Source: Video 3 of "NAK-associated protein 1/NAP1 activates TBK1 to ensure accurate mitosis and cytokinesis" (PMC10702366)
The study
The authors ask whether NAP1, known as an adaptor of TBK1 in innate immunity, has a role in cell division. They use human cell lines, including near-diploid DLD-1 cells whose endogenous NAP1 carries an N-terminal FKBP12 F36V tag, so that adding the ligand dTAGv-1 targets NAP1 for rapid degradation.

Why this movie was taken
It is one of four movies of dTAGv-1-treated cells (Videos 2-5), to be compared with an untreated movie (Video 1). Asynchronous FKBP12 F36V-NAP1 DLD-1 cells were given 1 µM dTAGv-1 for 1 h before imaging and kept in it during filming. Red is H2B-mCherry, transiently transfected, marking chromatin/nuclei (not every cell need express it); grey is transmitted light (brightfield). Single panel, 40x objective, one image every 3 min; the printed clock, read as h:min, runs from 00:00 to 05:33. Playback is 4 frames per second. No scale bar is given.

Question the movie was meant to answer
How do cells treated to remove NAP1 go through mitosis and cytokinesis, how long do the stages take, and what becomes of the cells?

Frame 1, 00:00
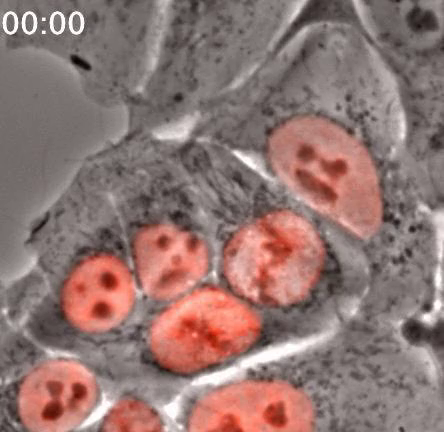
These are DLD-1 colorectal epithelial cells, flat and joined in a sheet with a cell-free gap at one edge. To divide, such a cell condenses its chromosomes, rounds up, aligns them on a bipolar spindle, separates them at anaphase, then pinches in two by cytokinesis and abscission. In other work, TBK1 is active at centrosomes in mitosis, and NAP1 is an adaptor that binds and helps activate it. Here dTAGv-1 recruits the VHL ubiquitin ligase to tagged NAP1, sending it to the proteasome. The movie tests whether division then slows or fails. NAP1 itself is not imaged, so its loss is assumed from the hour of pretreatment.

No labelled cell is in mitosis yet. H2B-mCherry fills smooth-edged nuclei, and most contain sharp H2B-poor nucleoli, as expected in interphase. Two adjacent central nuclei differ: their chromatin is coarse and uneven, and their nucleoli are irregular. This may mean late G2 or early prophase condensation, though their outlines are intact and the cytoplasm around them remains spread. I see no clear border between these two, so they may share one cytoplasm. A binucleate cell would carry two chromosome sets and probably extra centrosomes into mitosis; whether they condense in step will test this.

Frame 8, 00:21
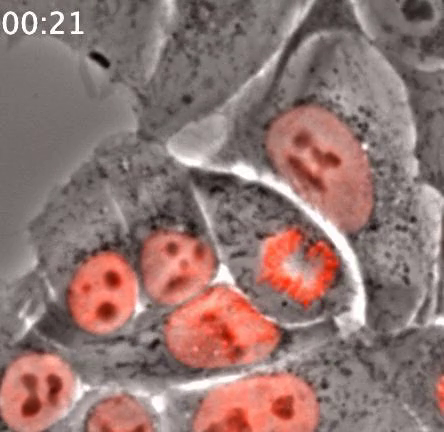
The right-hand of the two central cells has entered mitosis and reached prometaphase. Its chromatin condenses into coarse threads by 00:06. By 00:12 the smooth nuclear outline is gone and separate chromosome arms splay into the cytoplasm, so the nuclear envelope broke down between those times, the starting point for timing this division. Within another 3 to 9 min the chromosomes gather into an open ring around an H2B-free centre. In other human cells, early prometaphase chromosomes circle the nascent spindle this way, so microtubules probably fill the hole. A rosette around a monopolar spindle could look similar, and spindle poles are not labelled.

The cell also pulls its margins in and its borders sharpen, as expected when the cortex contracts and adhesions loosen for rounding.

The lower nucleus stays intact, and a border now separates it from the mitotic cell, so my suggestion of a shared cytoplasm looks wrong. Treatment has not blocked mitotic entry in this cell.

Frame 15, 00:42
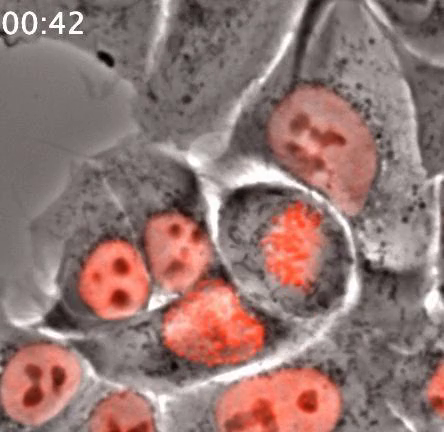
The mitotic cell is congressing its chromosomes. The ring fills in by 00:27, and by 00:30 the chromosomes form a broad band across the cell, with organelle-poor cytoplasm beside it where spindle microtubules probably exclude mitochondria. A band is expected when sister kinetochores are pulled from two poles, so this favours a bipolar spindle over the monopolar rosette I raised. The band remains thick and ragged through 00:42, so alignment is probably incomplete, and its slow turning suggests the spindle is still orienting. At 30 to 36 min after envelope breakdown, this alone does not show a delay.

Rounding lags behind: the cell keeps a pointed end until about 00:36, then becomes oval by 00:42, probably through cortical actomyosin tension and osmotic pressure.

The lower cell is now in late prophase. Its chromatin has coarsened into granules and threads, its nucleoli are fading, and by 00:42 its nuclear outline is uneven, suggesting the envelope is close to breakdown. A second cell is therefore entering mitosis under treatment.

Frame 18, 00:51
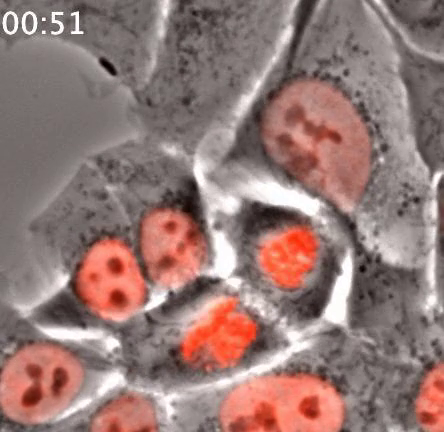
The first mitotic cell still has not separated its sisters 39 to 45 min after envelope breakdown, and its chromosomes have drawn together instead of thinning into a clean metaphase plate. The ragged band of 00:42 shortens and broadens into a compact, smoother-edged mass by 00:51. A plate tilting toward face-on could look like this as the spindle rotates. Alternatively, the spindle may have lost tension or collapsed, or the cell may be leaving mitosis without segregation; a return to a band or nuclear re-formation would tell these apart. The elapsed time alone does not prove a delay.

The cell also loses its oval outline and becomes smaller and angular, with bright borders widening around it. It may be retracting or rising out of focus, so rounding is not simply progressing.

The lower cell enters prometaphase: its envelope probably breaks down between 00:42 and 00:45, when its outline turns ragged. Its chromosomes gather into a lobed, dense mass by 00:48, without alignment, while the cell remains elongated.

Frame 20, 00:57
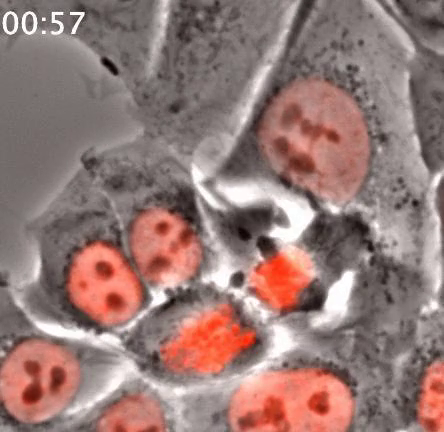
The first mitotic cell is starting to cleave although its chromosomes have not visibly parted. By 00:54 bright clefts open on opposite sides of it, and by 00:57 dark, granular cytoplasm bulges as two lobes either side of a waist, with round blebs on the cortex. Blebbing lobes with constriction between them are expected when Cdk1 activity falls and RhoA drives actomyosin at the equator, so the cell has probably left metaphase 39 to 48 min after envelope breakdown. Early apoptotic shrinkage with blebbing could look similar.

The chromatin stays one compact mass beside the waist. Its paler rim lies over a bright phase halo, which weakens the overlaid H2B-mCherry, so it cannot be counted as a second set. Sisters overlapping along the viewing axis remain possible: the untreated cell of Video 1 also turned its plate face-on just before anaphase. One cell cannot separate NAP1 loss from transfection or light stress.

The lower cell rounds into an oval while its chromosomes remain a broad, ragged mass with projecting arms, so it is still in prometaphase, 12 to 15 min after envelope breakdown.

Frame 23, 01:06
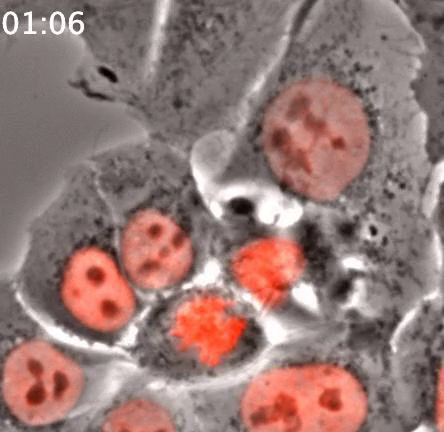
The first mitotic cell is leaving mitosis with its cleavage incomplete. Its chromatin stays dense through 01:00, then broadens and turns mottled by 01:03 to 01:06, as happens when falling Cdk1 activity lets chromosomes decondense. At 01:03 clefts still notch the cell from both sides, with dark, blebbing cytoplasm beyond the waist, but the chromatin reaches into that waist as a single mass, so the contractile ring has not closed. In other cells, chromatin lying across the cleavage plane can stall a furrow. Death is now less likely, because apoptotic chromatin usually stays condensed or fragments.

I see no two separated sister sets, and the mass holds about 94% of its prometaphase H2B-mCherry at 01:06, so little chromatin can have gone elsewhere. Either the sisters never parted, which would give one tetraploid nucleus, or two sets overlap along the viewing axis. Whether one nucleus or two emerge will decide.

The lower cell remains in prometaphase 21 to 24 min after envelope breakdown. Its chromosomes gather from an elongated mass into a compact, notched one with protruding arms, but no plate forms. This is not yet clearly a delay.

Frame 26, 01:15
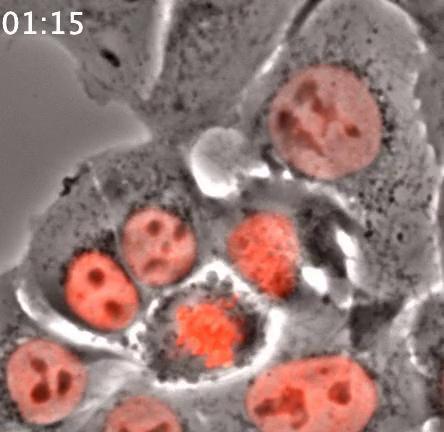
The first cell is rebuilding an interphase nucleus while its furrow relaxes. Between 01:09 and 01:15 its chromatin swells and pales into one smooth-edged body with small H2B-poor spots, one perhaps an early nucleolus. Meanwhile the upper cleft flattens out as cytoplasm spreads across it, although slits remain on the opposite side. Only one nucleus is evident, and by 01:15 it holds about as much H2B-mCherry as the whole cell did before division. No sister set was therefore left elsewhere, which favours exit without segregation and a tetraploid cell; two closely overlapping nuclei are a weaker alternative. Slippage under a sustained spindle checkpoint usually takes hours, so if no sisters separated, exit within about an hour would suggest that the checkpoint was weak or was satisfied or overridden.

The lower cell still has no metaphase plate 30 to 33 min after envelope breakdown. Its chromosomes stay clumped, with arms or small pieces projecting at the edge. Its margin draws in, and by 01:12 to 01:15 small blebs stud the cortex, probably where contractile actomyosin detaches membrane. The first cell blebbed before exiting, so this one may be about to follow; early death remains possible.

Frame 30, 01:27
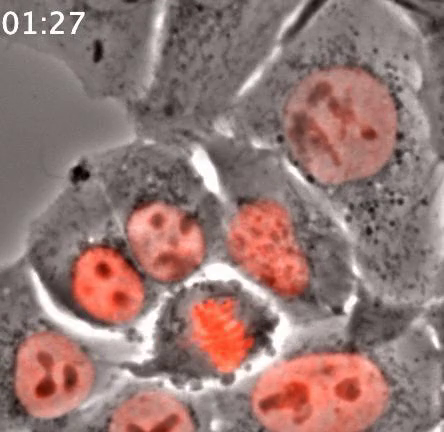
The lower cell has now congressed its chromosomes, so its cortical blebbing at 01:15 was not a sign of imminent exit or death. The stray pieces beside the clump at 01:18 are no longer separate by 01:21, and the mass narrows into a broad band. By 01:24 to 01:27 it has striations running across it, probably chromosome arms lying along the spindle axis, which favours a bipolar spindle. The band remains thick and no gap splits it, so alignment may still be incomplete and anaphase is not evident. At 42 to 45 min after envelope breakdown, it has reached the age at which the first cell's band compacted. Blebs persist, suggesting strong cortical contraction.

The first cell abandons its cleavage. The last slits beside its nucleus shrink and disappear by 01:27, rejoining the two lobes into one flat cytoplasm, as when a furrow regresses. Its chromatin pales around several small nucleolus-like spots. The nucleus becomes indented by 01:24, making the denser corner look like a continuous lobe; this favours one misshapen, probably tetraploid nucleus, though tightly apposed daughter nuclei remain possible.

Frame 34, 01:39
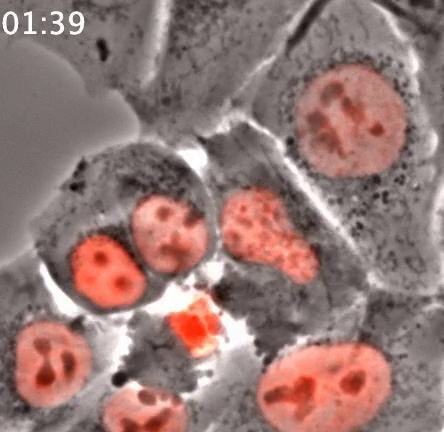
The lower cell is cleaving before its chromosomes have visibly separated. Its chromatin band turns and stays undivided through 01:33, while blebs collect at the cell's ends. By 01:36 the cell has stretched into two cytoplasmic lobes on either side of the band, and by 01:39 those lobes draw apart, leaving most chromatin in the narrowing middle. Furrowing normally needs falling Cdk1 activity and RhoA-driven actomyosin at the equator, so this cell has probably begun mitotic exit 48 to 54 min after envelope breakdown without its sisters parting. In other cells, such "cut" divisions follow failed sister disjunction or spindle force. By 01:39 a faint tail of H2B-mCherry already leads into the lobe nearer the first cell, so a little chromatin may be moving that way. The paler edges of the dense block lie over a bright phase halo and are not evidence of a second set.

The lobe nearer the first cell meets it without a visible border, where a bright line had separated the two until 01:33. The first cell's nucleus deepens its waist but remains continuous, strengthening the case for one misshapen nucleus.

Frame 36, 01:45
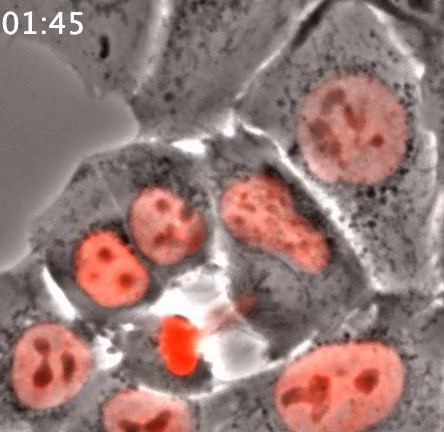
The lower cell is finishing a grossly unequal division, with nearly all its chromatin going to one side. At 01:39 its chromatin lay between the lobes; by 01:42 the dense mass has moved into one lobe, trailing a clumped strand toward the other. By 01:45 a pale H2B-mCherry thread crosses the cleft to a small patch in the opposite lobe. This is probably a chromatin bridge, as forms when sisters stay entangled or a kinetochore attaches to both poles. The cleavage at 01:39 therefore displaced most of the chromatin rather than cutting through it. An out-of-focus sister set could look faint, but its small size argues against this.

The dense mass becomes smoother and bilobed, blebs subside and both lobes flatten, supporting mitotic exit. Dark cytoplasm radiates from the small patch, perhaps organelles along microtubules. I cannot clearly tell whether that lobe is separate from the first cell.

The first cell's waisted nucleus persists, still with many small nucleoli, as is common soon after mitosis before nucleoli fuse.

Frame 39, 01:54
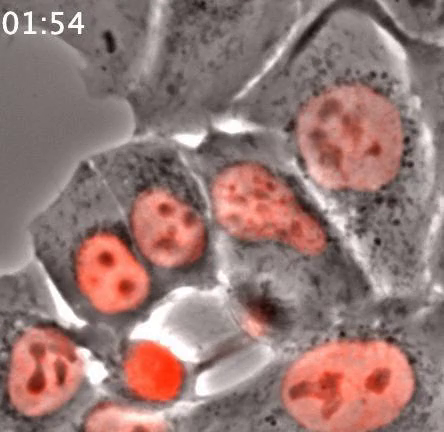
The lower cell's dense daughter is rebuilding a nucleus while its link to the opposite lobe narrows. Its bilobed chromatin rounds by 01:51 and swells into a broad, smooth disc by 01:54, still bright and without visible nucleoli. This fits early decondensation inside a re-forming envelope better than pyknosis, where chromatin would shrink.

As the two sides pull apart, the broad connection becomes a thin strand between cell-free gaps, probably an intercellular bridge drawn out before abscission. H2B-mCherry is faint along the strand but still present at 01:54, so stretched chromatin probably still runs through the bridge. In other cells a chromatin bridge delays abscission, and a failing delay ends in bridge breakage or in binucleation [PMC9730121]. The small patch stays at the opposite lobe's edge and holds only about 6 to 8% of the cell's H2B-mCherry, so it could become a micronucleus. Dark material gathers more tightly beside it, perhaps organelles collecting around a centrosome.

I still see no border between that lobe and the first cell's waisted nucleus. They may share cytoplasm through fusion or an earlier incomplete division, or simply overlap; my dismissal of shared cytoplasm at 00:21 may have been too firm.

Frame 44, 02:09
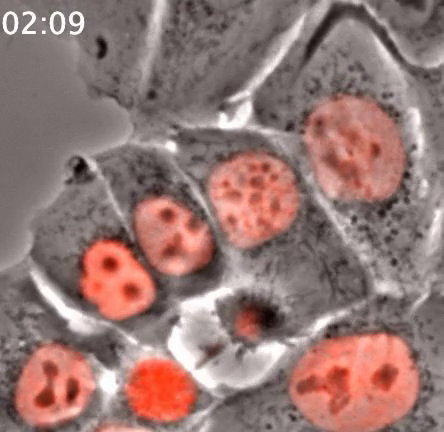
The lower cell's intercellular bridge gives way on the small patch's side. From 01:57 to 02:06 a strand with a dark swelling near the dense daughter still spans the gap and carries faint H2B-mCherry up to the patch. By 02:09 it has come away from the patch and shortened, while its other end still points to the dense daughter's margin. The swelling may be the midbody, and the break probably frees the stretched chromatin toward the dense daughter. Furrowing was seen at about 01:36 to 01:39, and in other human cells ESCRT-mediated abscission often takes an hour or more, so mechanical rupture is more likely than abscission at about half an hour, though a thin tether could remain unseen.

The dense daughter's nucleus enlarges and becomes grainy by 02:03, supporting decondensation over pyknosis, but it still shows no nucleoli. Across the gap, the small chromatin patch looks rounder, and the cortex beside it pushes out short spikes by 02:06 to 02:09. This may be re-spreading by a small, chromatin-poor daughter, but its border with the first cell remains unclear.

The first cell draws its nuclear lobe in by 02:03, leaving one round nucleus with many small nucleoli. This argues against two apposed nuclei and favours a single, probably tetraploid one.

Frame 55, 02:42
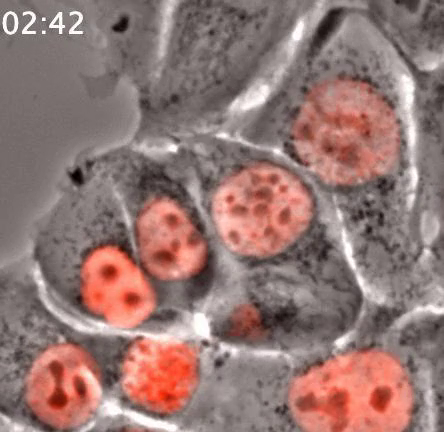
The lower cell's dense daughter is returning to interphase. Its nucleus swells, and its H2B-mCherry changes from a nearly even grain at 02:09 to coarse clumps with small dark gaps by 02:42, some perhaps early nucleoli. Across the cleft, the small chromatin patch grows paler and grainier without rejoining a larger nucleus, as a decondensing micronucleus would.

The bridge remnant rounds up into a knob on a stalk that reaches the dense daughter's margin at 02:12 to 02:15. It still carries faint H2B-mCherry, so it probably holds recoiled bridge chromatin, with or without midbody. The cells re-spread and close most of the gap by 02:21, probably through actin-driven protrusion, and the remnant then breaks into dark granules between them.

The patch and the first cell's round nucleus now lie within one continuous outline with no border between them, which strengthens shared cytoplasm, though thin overlapping cells could look alike.

In the upper-right neighbour, the nucleus rounds, its chromatin becomes granular and its nucleoli fade by 02:36 to 02:42. This may be late G2 or early prophase, a possible third mitotic entry.

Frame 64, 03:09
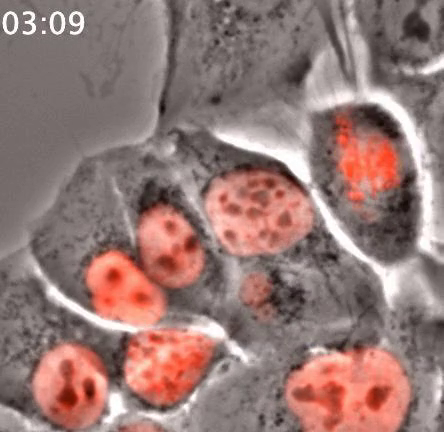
The upper-right neighbour has entered mitosis, the third cell to do so under treatment, confirming the prophase suspected at 02:42. Its chromatin coarsens into threads by 02:54. By 03:00 the round nuclear outline is gone and bright chromosome clumps have gathered, placing envelope breakdown between those times. At 9 to 15 min later it is in prometaphase, with a broad central mass and outlying groups at 03:06; the lower group is drawn closer by 03:09, while the upper one still projects. These may be chromosomes awaiting congression, but a multipolar spindle could also give this branched shape, and this nucleus was large enough to suggest extra DNA.

The cell retracts quickly after breakdown, leaving fine strands toward its neighbours, probably retraction fibres still anchored to the substrate.

The lower cell's dense daughter develops clearer H2B-poor spots, supporting decondensation and perhaps nucleolar re-formation. The small patch resolves into a rounded body with a smaller lobe, as expected of one or two micronuclei, still beside its dark granules.

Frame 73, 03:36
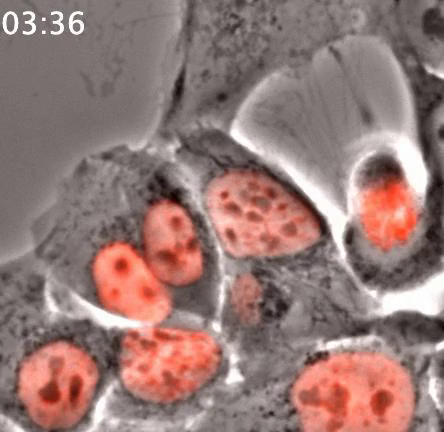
The upper-right cell has congressed its chromosomes and is probably just leaving metaphase. By 03:18 one small group is still stray near the cortex; it joins the mass or leaves focus by 03:24. The chromosomes then tighten into a band by 03:30, with organelle-poor cytoplasm on both sides. This favours a bipolar spindle and weakens my multipolar suggestion. The band is still whole at 03:33.

By 03:36, 36 to 42 min after envelope breakdown, the chromatin is broader along the cell's long axis, with a paler centre, and the cell has gone from a smooth oval to a narrow lobe above a wider one. This could be early anaphase with sisters still overlapping and the cortex beginning to furrow. A plate tipping face-on could give the same chromatin pattern: the untreated cell of Video 1 showed its plate face-on 3 to 6 min before its sisters were apart. The sisters are not yet resolved, so normal or failed segregation cannot be called.

As this cell rounded, it left a fan of retraction fibres. The small chromatin patch becomes one oval body, probably a persisting micronucleus.

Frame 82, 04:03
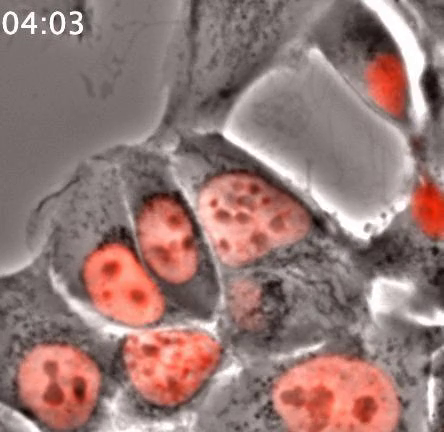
The upper-right cell has separated its chromosomes and cleaved. By 03:39 two dense chromatin masses lie in separate lobes, placing anaphase onset between 03:33 and 03:39, 33 to 45 min after envelope breakdown. Both lobes bleb until about 03:48; the upper one then spreads quickly over its former footprint, probably guided by retraction fibres, while its chromatin becomes smooth and compact, as in telophase.

Segregation is nearly equal, with similar H2B-mCherry in both masses at 03:57 (ratio about 0.93), although the lower daughter lies at the field's edge. It may not be clean. From 03:48 a faint H2B-mCherry spot, under 1% of the total, sits in the narrow link between the daughters, and by 03:54 a thin H2B-mCherry tail joins it to the lower chromatin. This suggests a lagging fragment or chromatin bridge near the midbody.

The small nucleus beside the first cell looks fainter and blurred, but its summed H2B-mCherry is unchanged while its area grows, so it is flattening or decondensing rather than losing chromatin.

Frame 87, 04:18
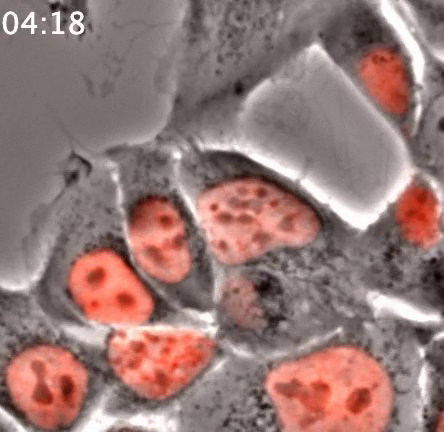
The upper-right division is completing nuclear exit from mitosis in both daughters. Their H2B-mCherry fades from dense and even to paler and grainy while each total stays nearly constant, so swelling nuclei are diluting it rather than losing histone. The lower nucleus rounds off its taper and shows small H2B-poor spots by 04:18, probably nucleoli re-forming as Cdk1 activity falls and rRNA transcription resumes. With the lower daughter now wholly in view, the two nuclei carry H2B-mCherry within about 5% of each other, so segregation was roughly equal. The H2B-mCherry tail from the lower nucleus is gone by 04:18, leaving a faint spot near the upper daughter; a fragment or broken bridge would look like this, but abscission cannot be called.

The first cell's large, multinucleolar nucleus becomes indented again on the side facing the persistent small nucleus, probably bent by cytoskeletal forces. The dense daughter's chromatin remains coarsely clumped, so its recovery lags, and a bright border still runs between it and the lobe holding the small nucleus at 04:15 to 04:18.

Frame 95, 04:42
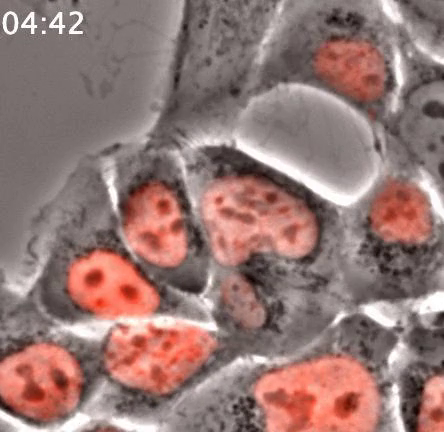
The dense daughter is losing its visible boundary with the lobe holding the small nucleus. The bright border between them at 04:18 is last continuous at about 04:21, breaks up by 04:27 and is gone by 04:39. Membranes reopening into a shared cytoplasm, a late failure of the earlier cleavage, would do this; thin cell edges sliding over each other could look the same, as no membrane marker is present.

The first cell's nucleus folds from a shallow dent to a deep notch with dark cytoplasm pressed into it, perhaps by microtubules or organelles around a centrosome. The small nucleus sharpens into an oval with small H2B-poor spots, so it may be more than a simple micronucleus. It and the notched nucleus still show no clear border between them, while a seam against the upper-right division's lower daughter appears from 04:33.

Both upper-right daughters settle into G1-like interphase, paling and broadening, with dark organelles gathered beside each nucleus. The upper one migrates toward the gap, whose angular edge becomes a smooth arc by 04:39, probably through lamellipodial advance and actomyosin tension. The H2B-mCherry spot persists below its nucleus at 04:42, favouring a lasting fragment or bridge remnant. Below the spot a thin strand bears a dark swelling, possibly a midbody; abscission remains unproven.

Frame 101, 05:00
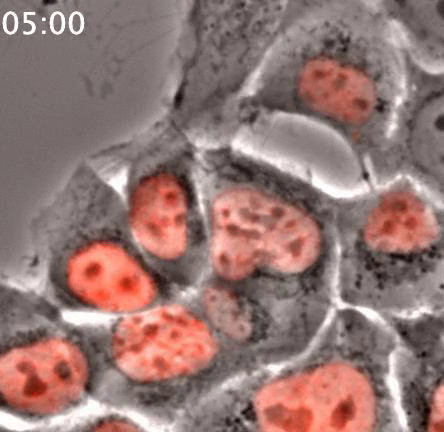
The upper-right division's daughters are re-joining the sheet. The seam between the lower daughter and the first cell, patchy at 04:45, becomes a continuous bright border by 04:54 to 05:00, as when re-spreading cells meet and probably rebuild cadherin junctions. The upper daughter advances with its nucleus, compressing the gap to a lens.

The H2B-mCherry spot travels below that nucleus, above a thin dark strand that runs along the gap's edge toward the lower daughter and bears a dark swelling. This strand may be a surviving intercellular bridge with its midbody, or a retraction fibre; abscission remains unproven about 75 to 80 min after cleavage.

No border forms between the first cell's notched nucleus and the small nucleus, so shared cytoplasm remains likely. Organelles hug both the notch and the small nucleus, perhaps at separate centrosomes. The small nucleus shifts toward the dense daughter, across the place where their border was lost, so it may now lie in cytoplasm continuous with both. The dense daughter's nucleus rounds and its H2B-poor spots become more distinct, consistent with slow recovery.

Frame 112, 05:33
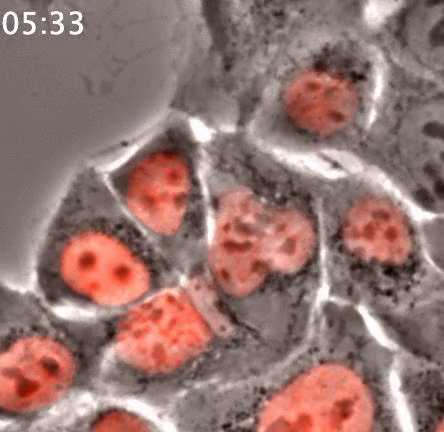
The first cell's large nucleus is being pinched from both sides. Dark, granular organelles press a second dent opposite the older notch, clearest from 05:27 to 05:33, leaving unequal lobes joined by continuous chromatin. Cytoskeletal forces on a large, pliable envelope probably cause this; it is not division, because the chromatin stays decondensed and nucleoli persist.

The small nucleus is squeezed into a thin strip along the dense daughter's nucleus, and their touching faces flatten. With no bright border between them, they may share one cytoplasm, and perhaps the first cell's too, as expected if cleavage reopened; overlap remains possible.

The upper-right daughters close the gap to a slit. The H2B-mCherry spot reaches the upper nucleus by 05:18 and is then indistinct, while a dark strand remains in the slit, so abscission stays unproven.

Under treatment, all three followed cells entered and left mitosis and survived: two exited abnormally, while one divided into nuclei with nearly equal H2B-mCherry. One untreated cell (Video 1) reached anaphase sooner, 24 to 30 min after envelope breakdown, but so few cells cannot assign the cause to NAP1 loss.

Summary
Division of these DLD-1 cells couples chromosome segregation by the spindle to cleavage by cortical actomyosin. In two adjacent cells, that coupling appeared to fail. The first lost its nuclear envelope at 00:06-00:12, formed a ragged chromosome band by 00:30, and began to cleave at 00:54-00:57 around one undivided chromatin mass. Its clefts regressed by 01:27, and one nucleus, holding about all the cell's H2B-mCherry and so probably tetraploid, re-formed from 01:09. The second broke down its envelope at 00:42-00:45 and cleaved at 01:36-01:39 without visible sister separation. Over 90% of its chromatin went to one side, and a small patch reached the other, joined by a chromatin bridge (01:45) that came away from the patch by 02:09. The border between the dense nucleus and the lobe with the small nucleus faded at 04:21-04:39, and the nuclei touched by 05:33. A third cell, with envelope breakdown at 02:54-03:00, had separated its chromosomes by 03:39 into nuclei with nearly equal H2B-mCherry, leaving a small spot between them. All three returned to interphase-like states. The first cell's nucleus stayed abnormal, deeply notched by 05:33.

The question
The movie answers partly. Treated cells still entered mitosis, congressed chromosomes and survived to the end of filming. Envelope breakdown to first cleavage took about 39-48 and 48-54 min in the first two cells, and breakdown to anaphase 33-45 min in the third, against 24-30 min in the one untreated cell of Video 1. This suggests a modest delay, not a long arrest, but one control is too few. Two of three exits were abnormal: a regressed cleavage leaving one nucleus (00:54-01:27) and a grossly unequal cleavage (01:36-01:54). One was near normal (03:39-04:18). Another treated cell, in Video 4, also cleaved into very unequal chromatin masses, so that outcome recurs in these selected movies. Abscission timing is unresolved without a bridge marker. Few cells, unmeasured NAP1, transient transfection and light exposure mean NAP1 loss cannot be assigned as the cause here.

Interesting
1. The two failing cells were neighbours that entered mitosis about 35 min apart, while a more distant cell divided well. They may be sisters sharing an inherited defect, such as extra centrosomes, which would make them non-independent. This is a guess; lineage tracking from the previous division with a centrosome marker would test it.

2. The small nucleus's lobe never showed a clear border with the first cell, and lost its border with the dense daughter at 04:21-04:39. Two failed cleavages may have merged into one multinucleate cell, whose several centrosomes could also press the notches seen in the first nucleus from 04:18. The lost border is clear, shared cytoplasm uncertain; a membrane marker, photobleaching of a cytoplasmic protein and centrin would test it.

3. Chromatin in the second cell's dense daughter stayed coarsely clumped for over three hours, whereas the third cell's daughters showed nucleolus-like spots within about 40 min of anaphase. The first cell, also with undivided chromatin, re-formed such spots within about 30 min, so DNA amount alone does not explain it; damage from the bridge or poor nuclear rebuilding might. I am moderately sure of the difference; a nuclear-import reporter and γH2AX staining would separate these.

